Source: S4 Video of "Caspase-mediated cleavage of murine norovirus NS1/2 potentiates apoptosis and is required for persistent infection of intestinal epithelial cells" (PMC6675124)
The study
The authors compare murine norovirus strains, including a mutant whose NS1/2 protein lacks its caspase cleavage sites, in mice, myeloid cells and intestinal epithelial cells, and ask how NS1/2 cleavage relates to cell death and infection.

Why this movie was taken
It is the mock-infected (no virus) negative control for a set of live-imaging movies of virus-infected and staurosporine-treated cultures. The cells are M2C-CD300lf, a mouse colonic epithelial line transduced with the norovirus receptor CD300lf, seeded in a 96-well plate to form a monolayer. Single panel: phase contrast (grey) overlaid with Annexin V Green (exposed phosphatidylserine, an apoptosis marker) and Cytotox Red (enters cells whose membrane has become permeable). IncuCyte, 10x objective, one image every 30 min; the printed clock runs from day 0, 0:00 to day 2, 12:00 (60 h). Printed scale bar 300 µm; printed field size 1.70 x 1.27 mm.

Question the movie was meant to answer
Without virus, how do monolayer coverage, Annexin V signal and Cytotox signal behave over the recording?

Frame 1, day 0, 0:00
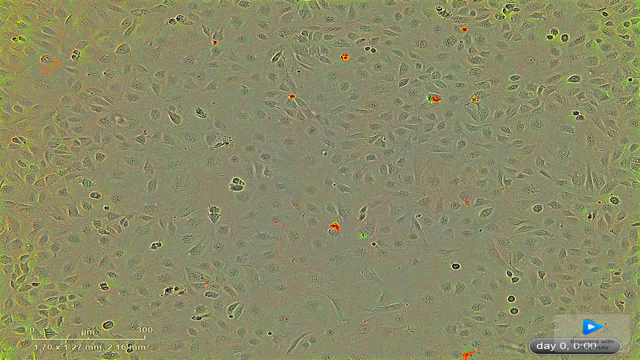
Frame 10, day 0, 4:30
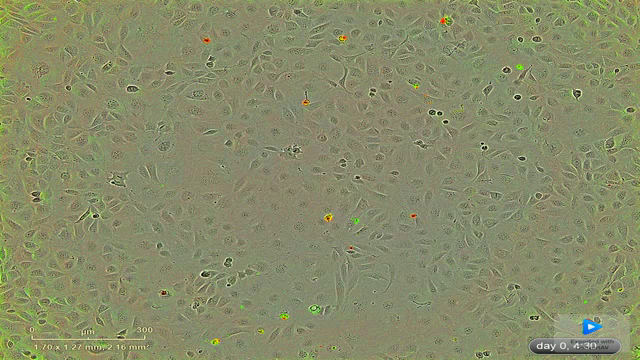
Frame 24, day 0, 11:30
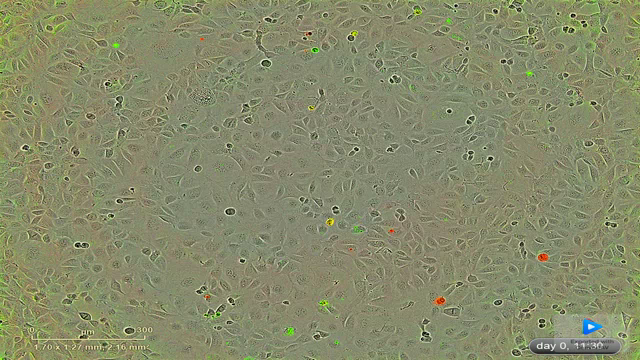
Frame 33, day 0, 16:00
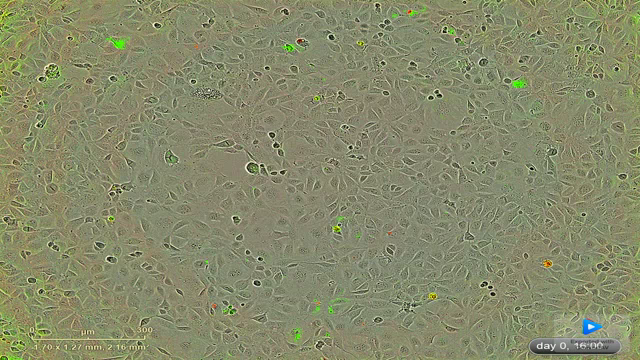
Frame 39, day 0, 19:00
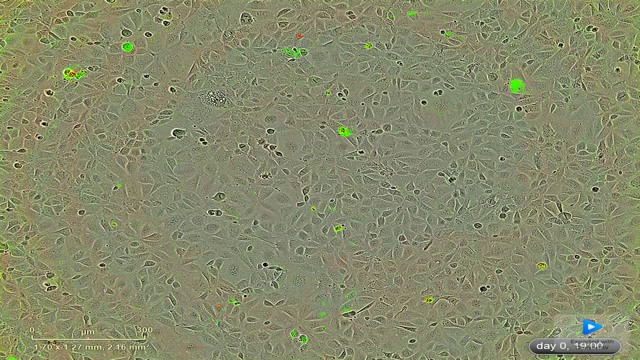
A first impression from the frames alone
One giant flat cell may have a 50-hour history: early uptake of a dead cell's label, rounded cells lodged on it, then its own death with leakage. Seen: a Cytotox- and Annexin V-positive remnant lies here at frame 1 and disperses into faint puncta over a broad flat cell by about frames 7-18. Faint puncta recur over a pale, broad area at about the same place in frames 24-28 and near frame 38. Small rounded cells stay on or beside this area through day 1, and one becomes Annexin V-positive near frame 57. By frames 61-93 the underlying cell is clearly outlined and far larger than its neighbours. Its label becomes a streak along its edge near frame 99. Rounded bodies replace it by frame 109, then become a lobed Annexin V cluster with a Cytotox patch from frame 114. Established: intestinal epithelial cells can engulf dying neighbours, and cell-in-cell events can produce multinucleate cells. Inference: an epithelial cell that repeatedly takes up or holds dying cells may become enlarged and later die. The notes treat these stages separately and do not link them from frame 1. Continuity of identity between frames 18 and 55 is likely but not proven.

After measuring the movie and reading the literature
Giant gut cell's dye, passengers and death unlinked
In an uninfected gut-cell layer, one cell whose nucleus was already oversized probably picked up dye-stained debris that faded by about 20 hours, rounded cells then sat on it, and a giant flat cell at that place collapsed at about 54 hours; the debris did not cause the large nucleus, and a link to the death cannot be tested here.

Two things the first reader's chain needs could not be shown: that one cell persists from frame 1 to 108, and that its load led to its death. The stages themselves are mostly real, in one example.

Two dead-cell remnants lie in this area at frame 1. The right one meets a cell with a large speckled nucleus and by frames 10-15 forms a crescent around that nucleus. Faint label within 25 px covers 52-89 px in frames 1-15, falls unevenly, and is zero at every sampled frame from 45 to 54. Uptake and clearance is likeliest, but depth is untested and fading below threshold is not proof. Signal returns at frame 57, when one of three rounded passengers turns Annexin V-positive.

The strongest test is timing. At frames 3 and 5, before label reaches it, the nucleus is about 15 px across, while none of about 20 readable neighbours exceeds about 10 px. This debris therefore did not make this one nucleus large. Unlabelled giant cells also exist from frame 1 in the CW3 movie.

Identity is weaker than claimed. Abrupt retractions at frames 16-21 and 45-48 break the track, and two puncta-bearing areas at frames 19-20 become one broad cell by 24. Replacement, overlap or failed division remain possible.

The end is real: a pale oval is present at frame 108 and gone at 110. Annexin V area then rises from 16-43 to 134 px, with only 16-28 px of sustained Cytotox-dominant signal from frame 117. Some of that label was already attached.

Whether load matters for survival is undecided. In the mock movie 1 of 2 labelled giant cells collapsed and 0 of 1 unlabelled; the surviving labelled one was followed for 21 h and narrowed late. In the CR6 movie both labelled large-nucleus regions died (2 of 2), which goes against independence but is confounded by lytic infection. These counts cannot settle it.

The source paper plots whole-well areas to 48 h and shows a crop that appears to exclude this cell; epithelial phagocytosis is cited only as background. The nearest opened paper, PMC10837083, already shows intestinal epithelial cells engulfing damaged neighbours, and tissue cells in general do so.

I conclude that probable debris uptake, a nucleus that was already large and a late collapse share one place, with no demonstrated causal link. Scoring survival of loaded and unloaded giant cells at shorter intervals, with membrane and nuclear reporters, would decide.

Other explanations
1a. Uptake made the cell's nucleus large: under 5%. Against: large nucleus at frames 2-5 before label arrives (1 of 1 cell). Uptake before the recording is unseen.
1b. Holding dying cells contributed to its death: about 20%. For: order of events; S2 2 of 2 labelled regions died. Against: S4 giant B is labelled 21 h and still present; virus explains S2. Not decidable from these counts.
2. One cell throughout (compatible with the best reading): about 50%. For: position and large speckled nucleus before and after the gaps. Against: unresolved retractions at 16-21 and 45-48.
3. Replacement, overlap or failed division at frames 16-24: about 35%. For: contracted cell, two puncta-bearing areas at 19-20, one broad cell at 24. Against: no clean mitotic figure; it cannot explain the nuclear size at frame 2.
4. Label only on the surface: about 30%. For: no depth information; late streaks follow edges. Against: early label becomes a perinuclear crescent and ring moving with the nucleus.
5. Late cluster is mostly adherent dead material: about 25%. For: the streak was there from frame 99. Against: Annexin V area rises three- to four-fold after the oval goes.
6. Display or registration artefact: under 5%, though colour thresholds on compressed overlays are approximate.
Rivals overlap and do not sum to one.

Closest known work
Nearest opened: PMC10837083, non-professional efferocytosis of damaged enterocytes by neighbouring intestinal epithelial cells in neonatal mice and in organoid monolayers. Same: epithelial uptake with material near the nucleus. Differs: Salmonella model, engulfment shown by microscopy, no giant cells and, in the passages read, no later death of the eater.
PMC6695441 (opened): 21 normal tissue cell lines engulf dead homotypic cells, up to 8.6%. Differs: staining assay; its intestinal cultures are fibroblasts.
PMC3022573 (opened): mammary epithelial cells engulf apoptotic cells through MerTK. Differs: flow cytometry and tissue sections.
PMC6675124 (source, opened): background mention only.
Abstract openings only: PMC9816111 (entosis-like process with cytokinesis abnormalities), PMC5680555 (ingested outer segments and multinucleation in retinal pigment epithelium), PMC6400930 (stem cells engulf apoptotic bodies and divide).
Left as new: at most a single uncertain example of a pre-existing giant colonic cell with fading label and later collapse. The searches found no paper following such a cell, but they cover only titles and abstracts of open papers.

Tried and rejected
Automatic nuclear segmentation locked onto wrong objects and was dropped; sizes were read by eye on a grid. A fixed-circle label measure for giant B fell from 64 px at frame 96 to 0 at 114 because the cell and label moved out of the circle, as the images show; it is not used as clearance. A fixed-window measure for one S2 region was unregistered and mixed with neighbours, so it is not used. The left frame 1 remnant was rejected as the source. Not possible here: depth, acid-sensitive label, membrane or DNA reporters. Not done: a full census of giant cells by load and survival.

